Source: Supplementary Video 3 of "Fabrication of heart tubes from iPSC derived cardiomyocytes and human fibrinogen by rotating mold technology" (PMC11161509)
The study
The authors build tubular cardiac constructs by mixing human iPSC-derived cardiomyocytes (about 90%) and human foreskin fibroblasts (about 10%) into human fibrin, which sets inside a spinning mold. They test how the fabrication method, cell concentration and culture conditions affect the resulting tissue.

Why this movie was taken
It is one half of a comparison between tubes made in the rotating mold and tubes cast statically at the same cell concentration (25 million cells/mL). This one is a rotating-mold tube after 8 days in serum-free medium, viewed onto its outer surface. The cardiomyocytes come from the "Ruby" reporter line (MHHi001-A-5), which carries the calcium sensor GCaMP6f (green, brighter when calcium rises) and nuclear RedStar; only the green signal is shown. Single panel, live stereomicroscope recording. The methods give 60 frames per second; the printed clock runs from 00:00 s to 07:29 s, probably about 7 s in all (the format after the colon is not explained). Scale bar 500 µm.

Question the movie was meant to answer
How does the calcium signal behave over time and across the field in a tube made by this method?

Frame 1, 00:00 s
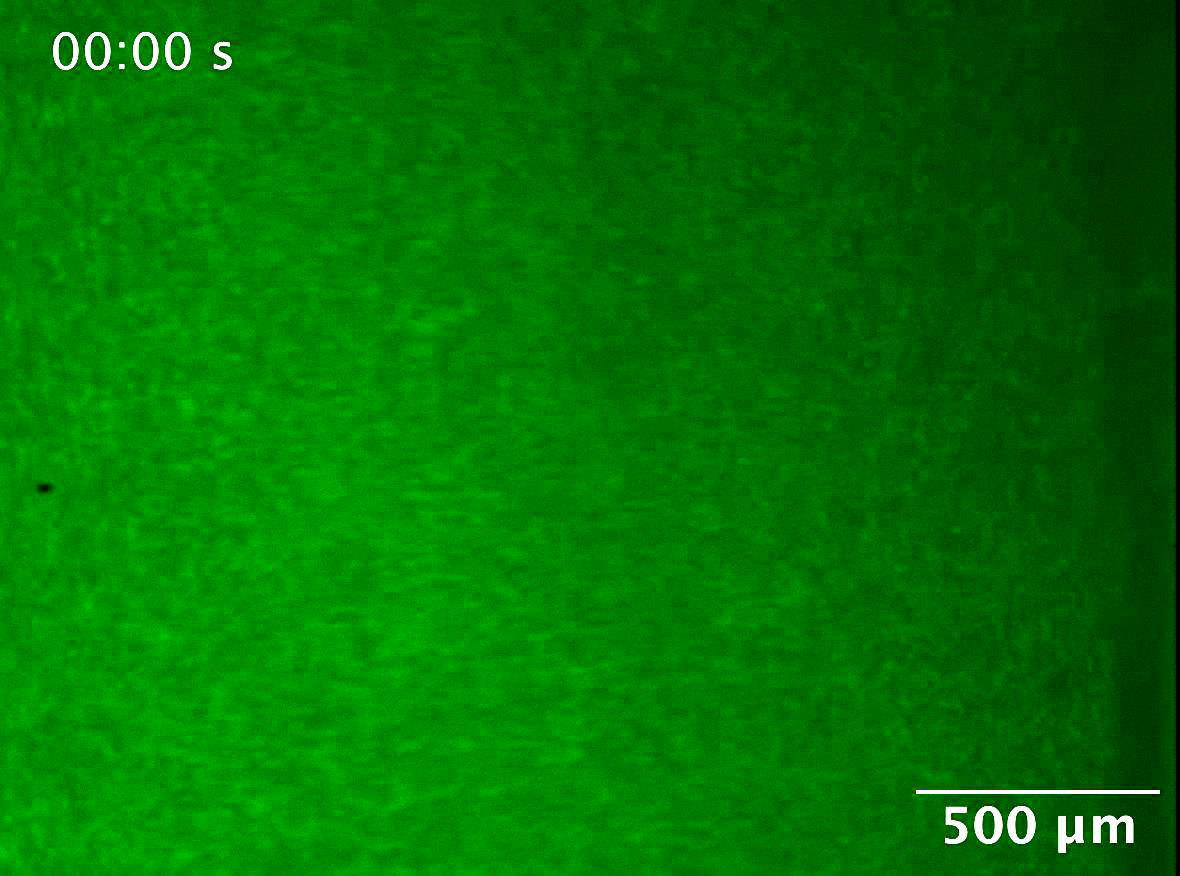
The wall of this tube is a fibrin gel packed with human iPSC-derived cardiomyocytes and a minority of fibroblasts, and GCaMP6f reports cytosolic calcium in the cardiomyocytes only; the fibroblasts carry no sensor. In cardiomyocytes generally, an action potential opens L-type calcium channels, the entering calcium triggers further release through ryanodine receptors, and the ions bind troponin so the myofilaments contract. SERCA and the sodium-calcium exchanger then clear the calcium and the cell relaxes. Where gap junctions link neighbours, excitation spreads within milliseconds to tens of milliseconds over distances like these. The movie therefore tests whether this wall fires as one coupled tissue, as a travelling wave, or as independent patches.

At the start, the sensor gives signal across nearly the whole surface, so cardiomyocytes probably form a continuous layer with no large cell-free gaps. Many short streaks lie roughly across the visible border, which hints at elongated, partly aligned cells, though single cells are not resolved. The fall in signal toward that border more likely reflects the wall curving away or uneven illumination than lower calcium. One frame cannot tell resting calcium from a transient already under way, because GCaMP6f has a baseline glow; the following frames must provide that reference.

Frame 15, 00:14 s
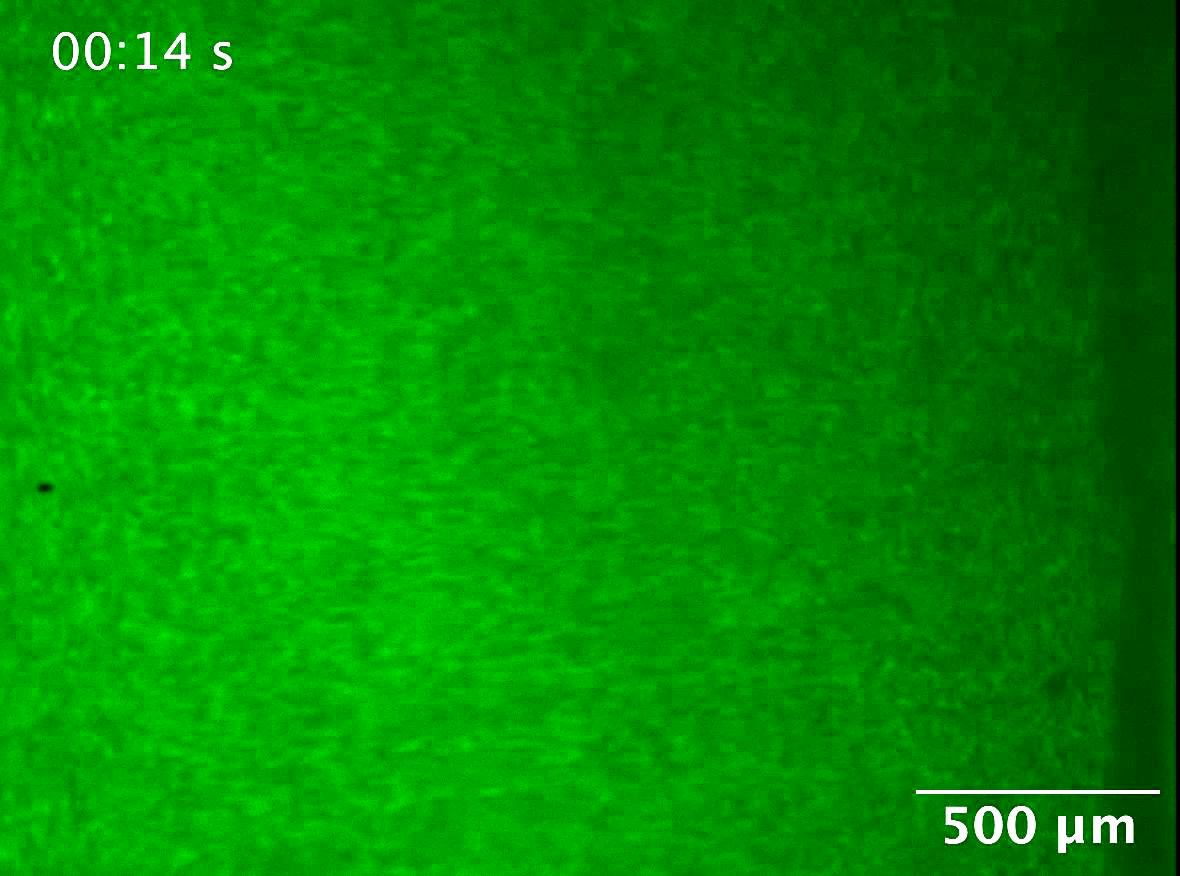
The cardiomyocytes across the whole visible wall raise their cytosolic calcium, and excitation appears to reach them in order rather than all at once, as when an action potential spreads through coupled cells. At 00:05 GCaMP6f signal has made nearly all of its rise toward one end of the field along the tube border (the leading end), but only about half toward the far end. By 00:14 every region has reached the top, about 20–25% above its opening level. The opening frame therefore caught a lower calcium state.

So this looks like one beat with a graded onset, and no patch stays silent or fires separately. A travelling wave would explain it. In other iPSC-derived cardiac tissues, however, reported speeds of about 9–21 cm/s (PMC7844414, PMC8086556) would cross this roughly 2.4 mm field in only about 11–27 ms. A camera that exposes its lines in sequence could also create a gradient, so one beat does not settle the cause. The rise is modest, probably because baseline glow and out-of-focus light from the thick wall dilute it. No clear shortening accompanies it, so contraction is either small here or restrained.

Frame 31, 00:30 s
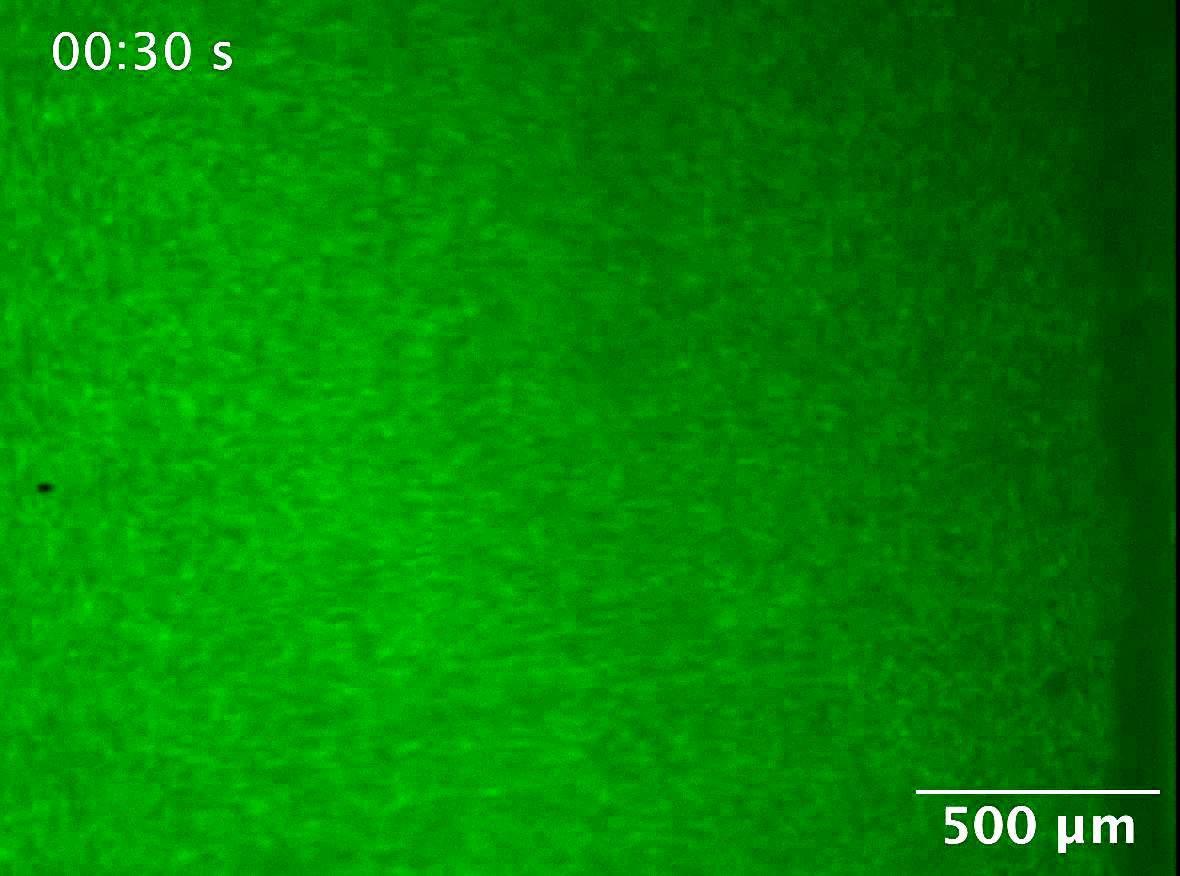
The cardiomyocytes begin to clear their calcium, with the wall passing from the top of the transient into decline. GCaMP6f signal is unchanged from 00:14 until it drops at 00:24, by about a quarter of the beat's gain. That flat stretch is one camera image repeated, since a new one appears only about every 9 counts (0.15 s), so it does not show that calcium itself stayed level. SERCA and the sodium-calcium exchanger are the probable cause of the fall, as calcium entry and release wane during repolarization. The sensor lets go of calcium slowly, so true cytosolic calcium may have fallen sooner and further.

The dimming involves the whole lit wall, with no patch left bright. The end that led the rise is at most slightly further down than the far end, a difference too small here to give recovery a direction. The streaked texture stays in place, so any contraction or relaxation is still too small to see here.

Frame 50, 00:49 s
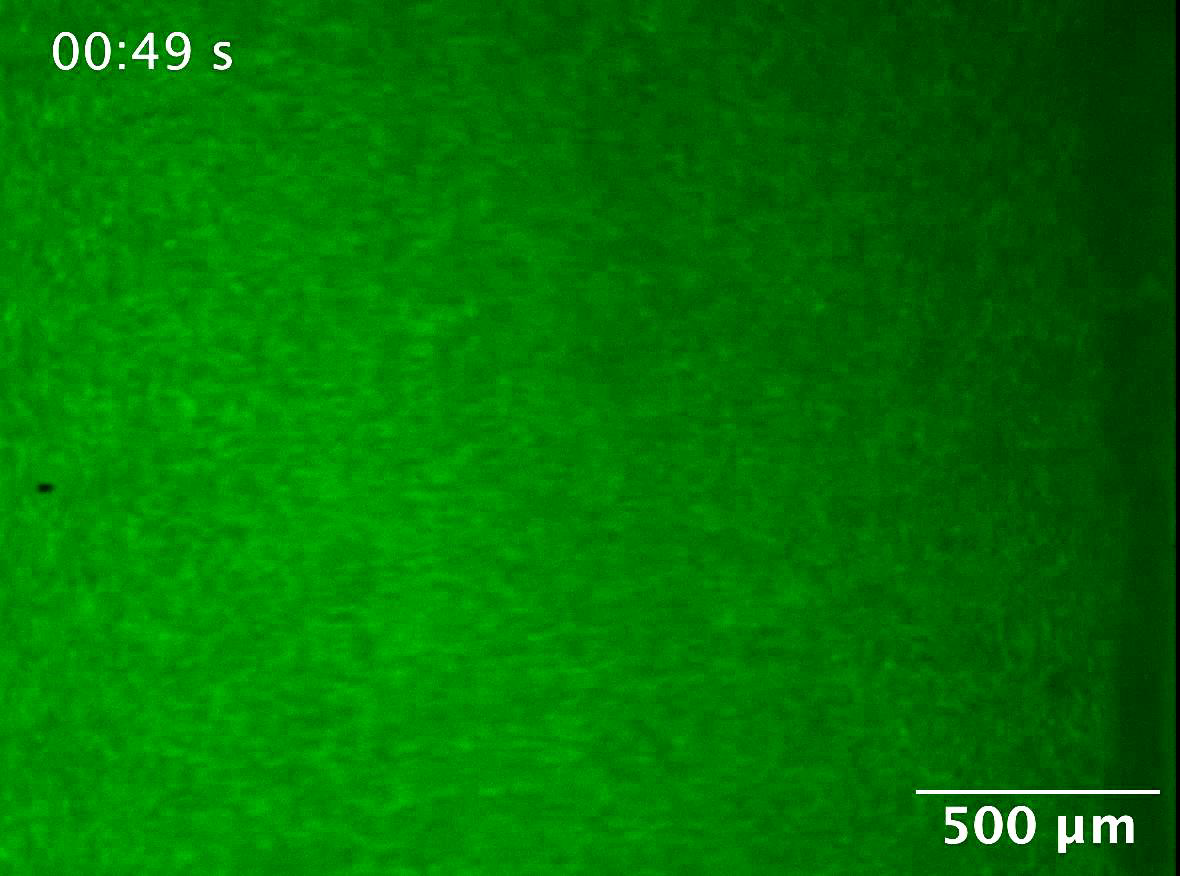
The cardiomyocytes continue to clear calcium, so the drop at 00:24 was the start of the transient's decay. GCaMP6f signal falls again at 00:33 and 00:42, in steps of similar size, and by then about 85% of the beat's gain is gone. The rise was complete within two camera images, whereas the fall takes at least three, about 0.3–0.4 s. That asymmetry is typical of cardiomyocytes: release channels open almost together, whereas SERCA and the sodium-calcium exchanger remove the ions gradually. Calcium unbinding from the sensor probably stretches the decay further; its half-time in solution is about 63 ms at 37 °C and 288 ms at 20 °C (PMC5138832).

Signal falls in both the brighter wall and the dim zone near its border, with no patch still firing. The end that led the rise is also lower first, by roughly a tenth of the beat's amplitude, as expected if the same transient starts there earlier. The flat stretch to 00:49 is again one repeated image. The streaked texture still shows no clear movement.

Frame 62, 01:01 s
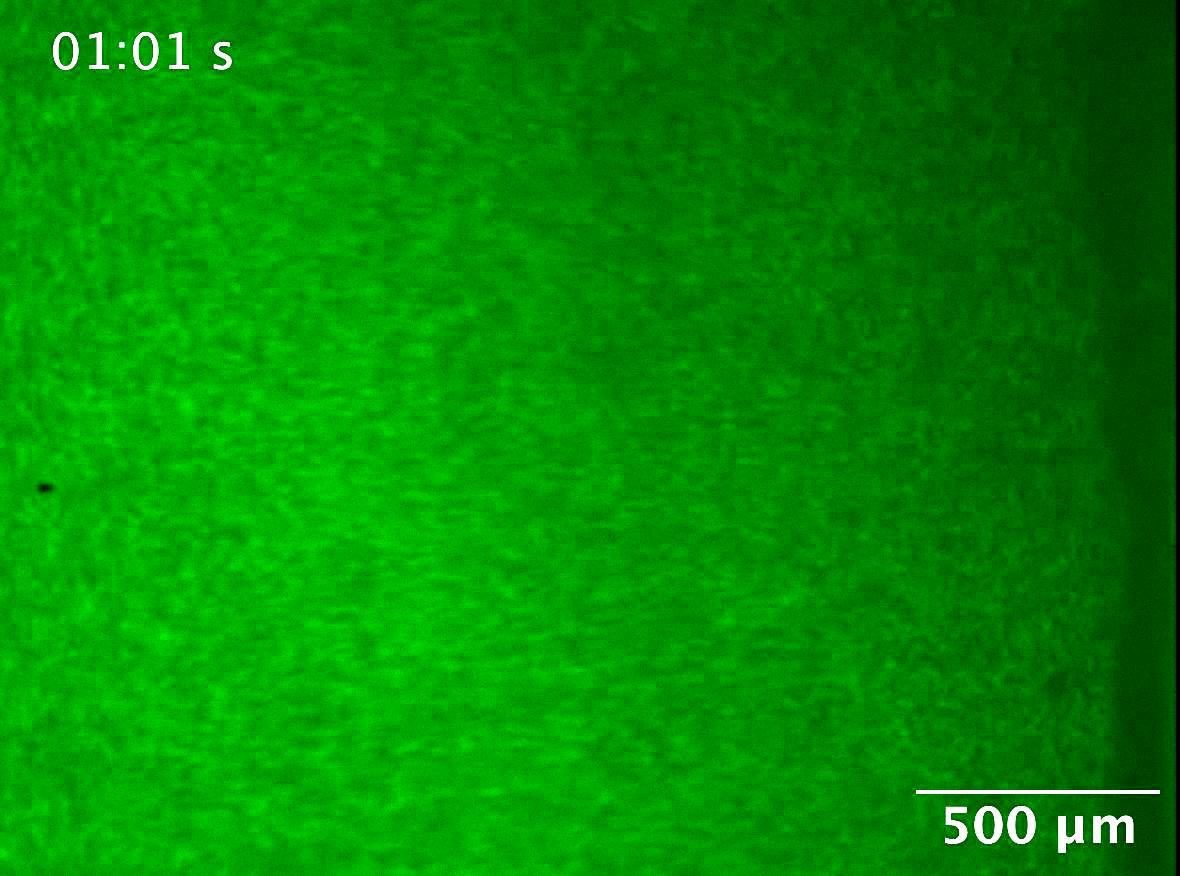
The cardiomyocytes fire a second calcium transient, most likely because another action potential has again opened L-type channels and triggered ryanodine-receptor release. GCaMP6f signal rises at 00:52, holds, and reaches the top at 01:01. At 00:52 the bright wall at the leading end has made about three quarters of its rise, the border zone at that end less than half, and the far end only about a quarter; by 01:01 all have caught up. The first beat began from the same end, so excitation probably enters this field there and spreads. With no stimulation mentioned, the beat is probably spontaneous pacemaking.

A line-by-line camera exposure would delay each whole line equally, so it does not explain why border-zone cells lag the bright wall within the leading end. It could still add to the lag along the border.

The clock rolls over after 59, supporting seconds:frames at 60 per second. The tops at 00:14 and 01:01 are about 0.8 s apart, or roughly 75 beats per minute, an estimate from one interval. With one image per 0.15 s, the true upstroke is unresolved, but the rise is still faster than the decay.

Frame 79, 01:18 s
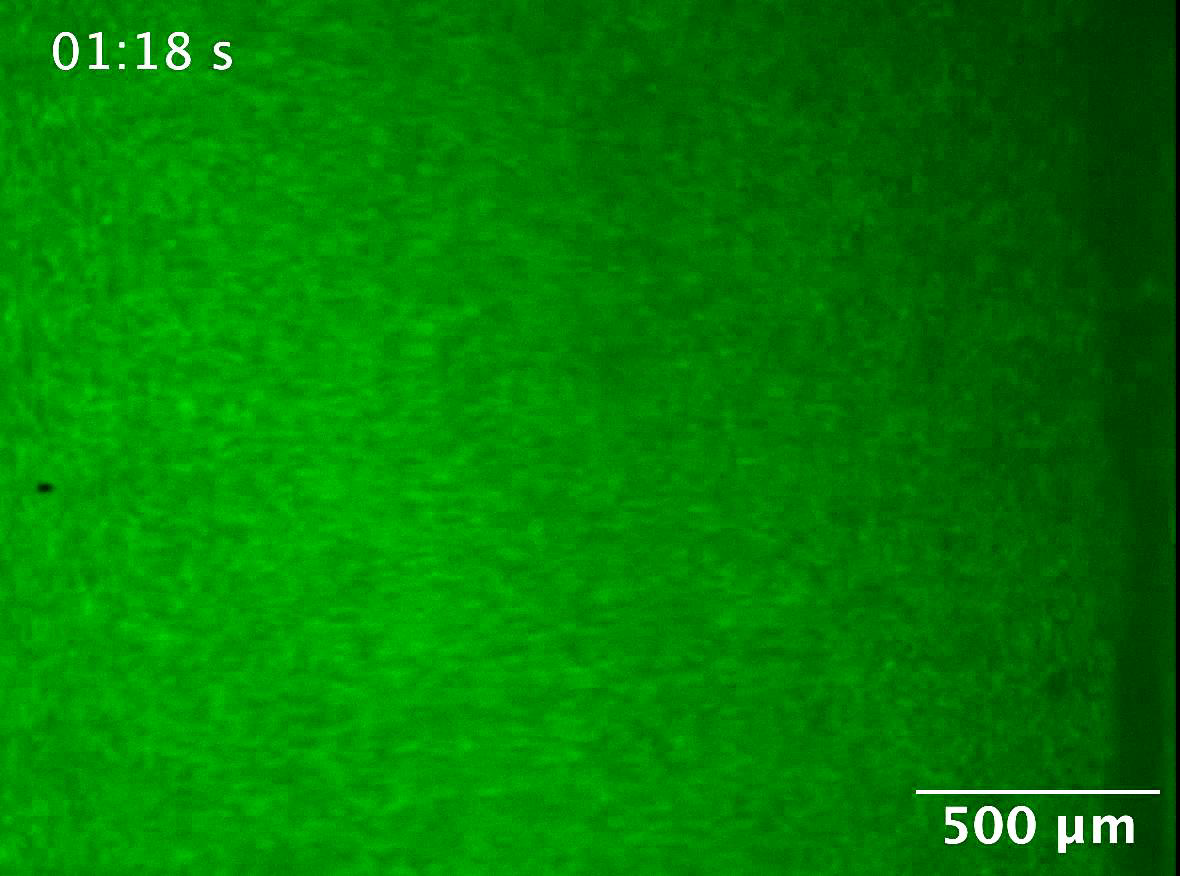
The cardiomyocytes are clearing the calcium of their second beat, as expected once repolarization closes the L-type channels and SERCA and the sodium-calcium exchanger outpace the remaining release. GCaMP6f signal is slightly lower at 01:10 and clearly lower by 01:18, so the decline is established within about 0.28 s of the top at 01:01. The first beat began to fall at a similar delay, which suggests that the wall repeats a similar transient; the coarse image refresh prevents a finer comparison of their shapes.

Signal falls across the lit wall and toward its dim border, with no patch left bright. It is furthest down at the leading end and highest at the far end, which still holds about 15% more of its beat's gain at 01:18. Recovery therefore follows the order of the rise, as expected if each region runs much the same transient after its own activation. The streaked texture again stays essentially in place, so this movie still shows the calcium signal of a beat without a measurable contraction, perhaps because the fibrin wall resists shortening.

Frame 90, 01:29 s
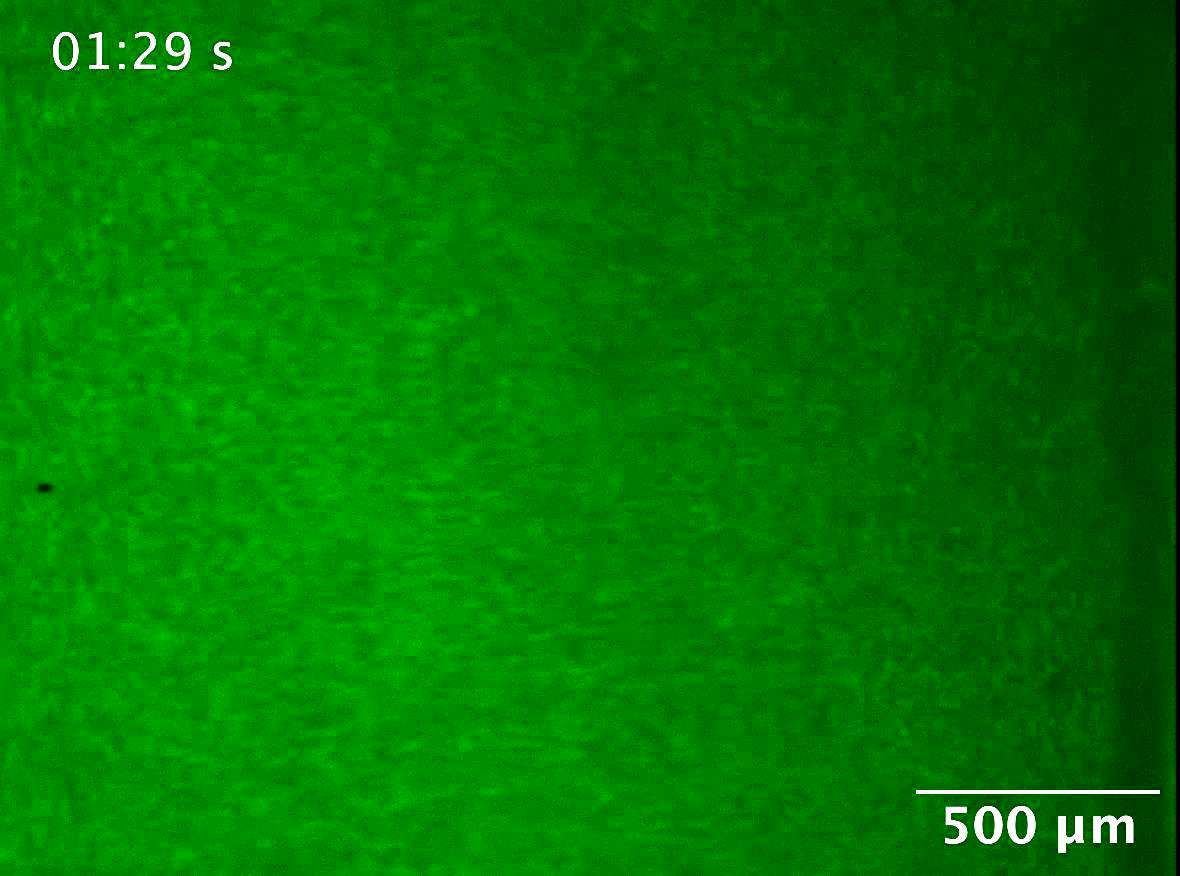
The cardiomyocytes lower their calcium further and are approaching diastole, the state in which little calcium remains on troponin and the myofilaments relax. SERCA is probably refilling the sarcoplasmic reticulum, restoring the store that the next beat will draw on. GCaMP6f signal holds to 01:27, then drops at 01:29 across the bright wall and the dim border zone. The sudden drop is the coarse image refresh, so the underlying decay is probably smooth.

About a fifth of the beat's gain remains, some 30% at the far end but only about 10% at the leading end, so cells that fired first are again further along in recovery. This low step comes about 0.47 s after the top at 01:01, and the first beat reached its matching low step at the same delay after 00:14. That strengthens the case for a regular, repeating transient, although the refresh limits the agreement to about 0.15 s. No region fires out of turn, and the texture shows no clear relaxation movement. If the rhythm holds, the next rise should begin near 01:40.

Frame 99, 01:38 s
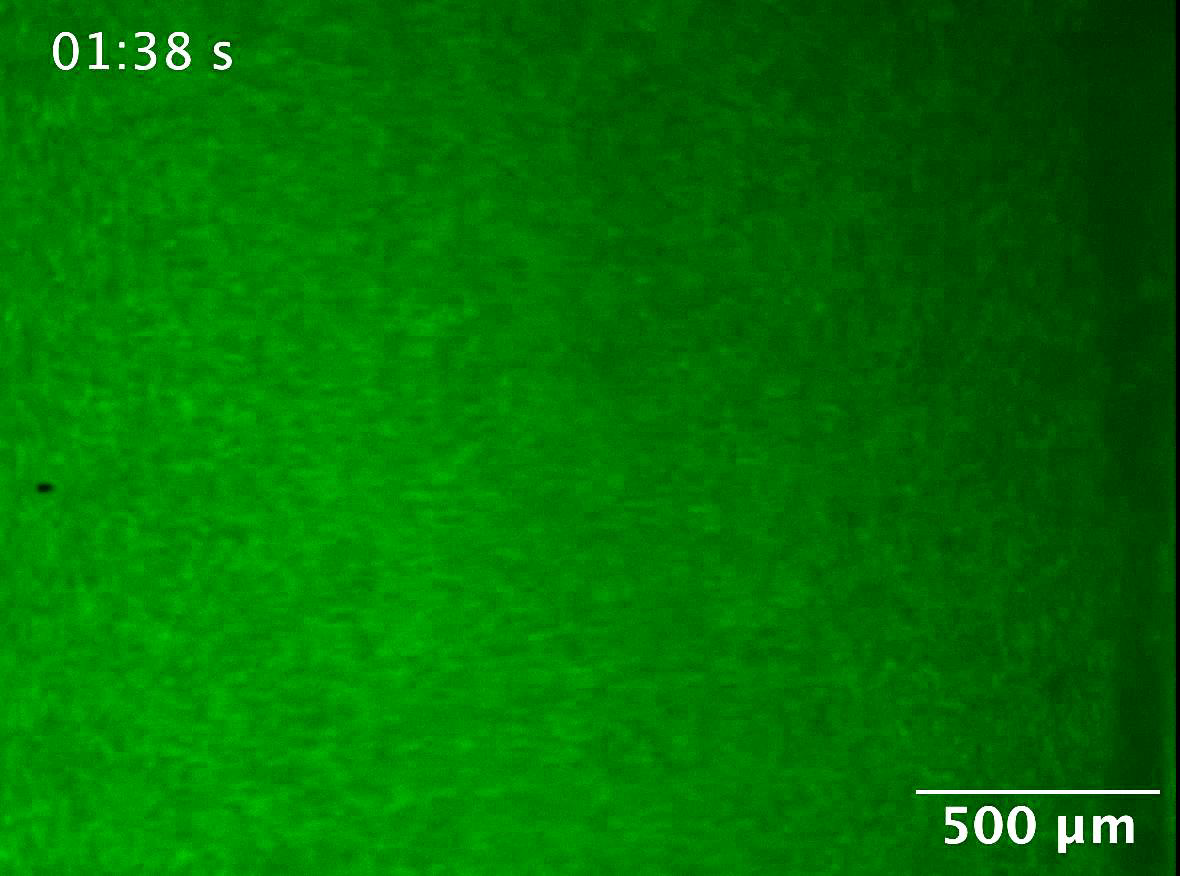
The cardiomyocytes over most of the wall reach diastole, as SERCA and the sodium-calcium exchanger finish removing the beat's calcium. GCaMP6f signal drops once more at 01:38, back to the level of the opening frame. The remaining glow is mostly the sensor's baseline and out-of-focus light, and cannot be read as an absolute calcium level.

The leading end does not follow: its cells in the bright wall are already slightly brighter than at 01:29, while all other regions have dimmed. The change is small, but it fits the next transient just beginning where the earlier ones led, with the rest of the wall still resting. In spontaneously beating iPSC-derived cardiomyocytes generally, slow membrane depolarization fills this pause, driven by pacemaker current and sodium-calcium exchange, but a calcium sensor cannot show it. Whether the pacemaker lies in this end or beyond the field is open. The streaked texture again shows no clear movement.

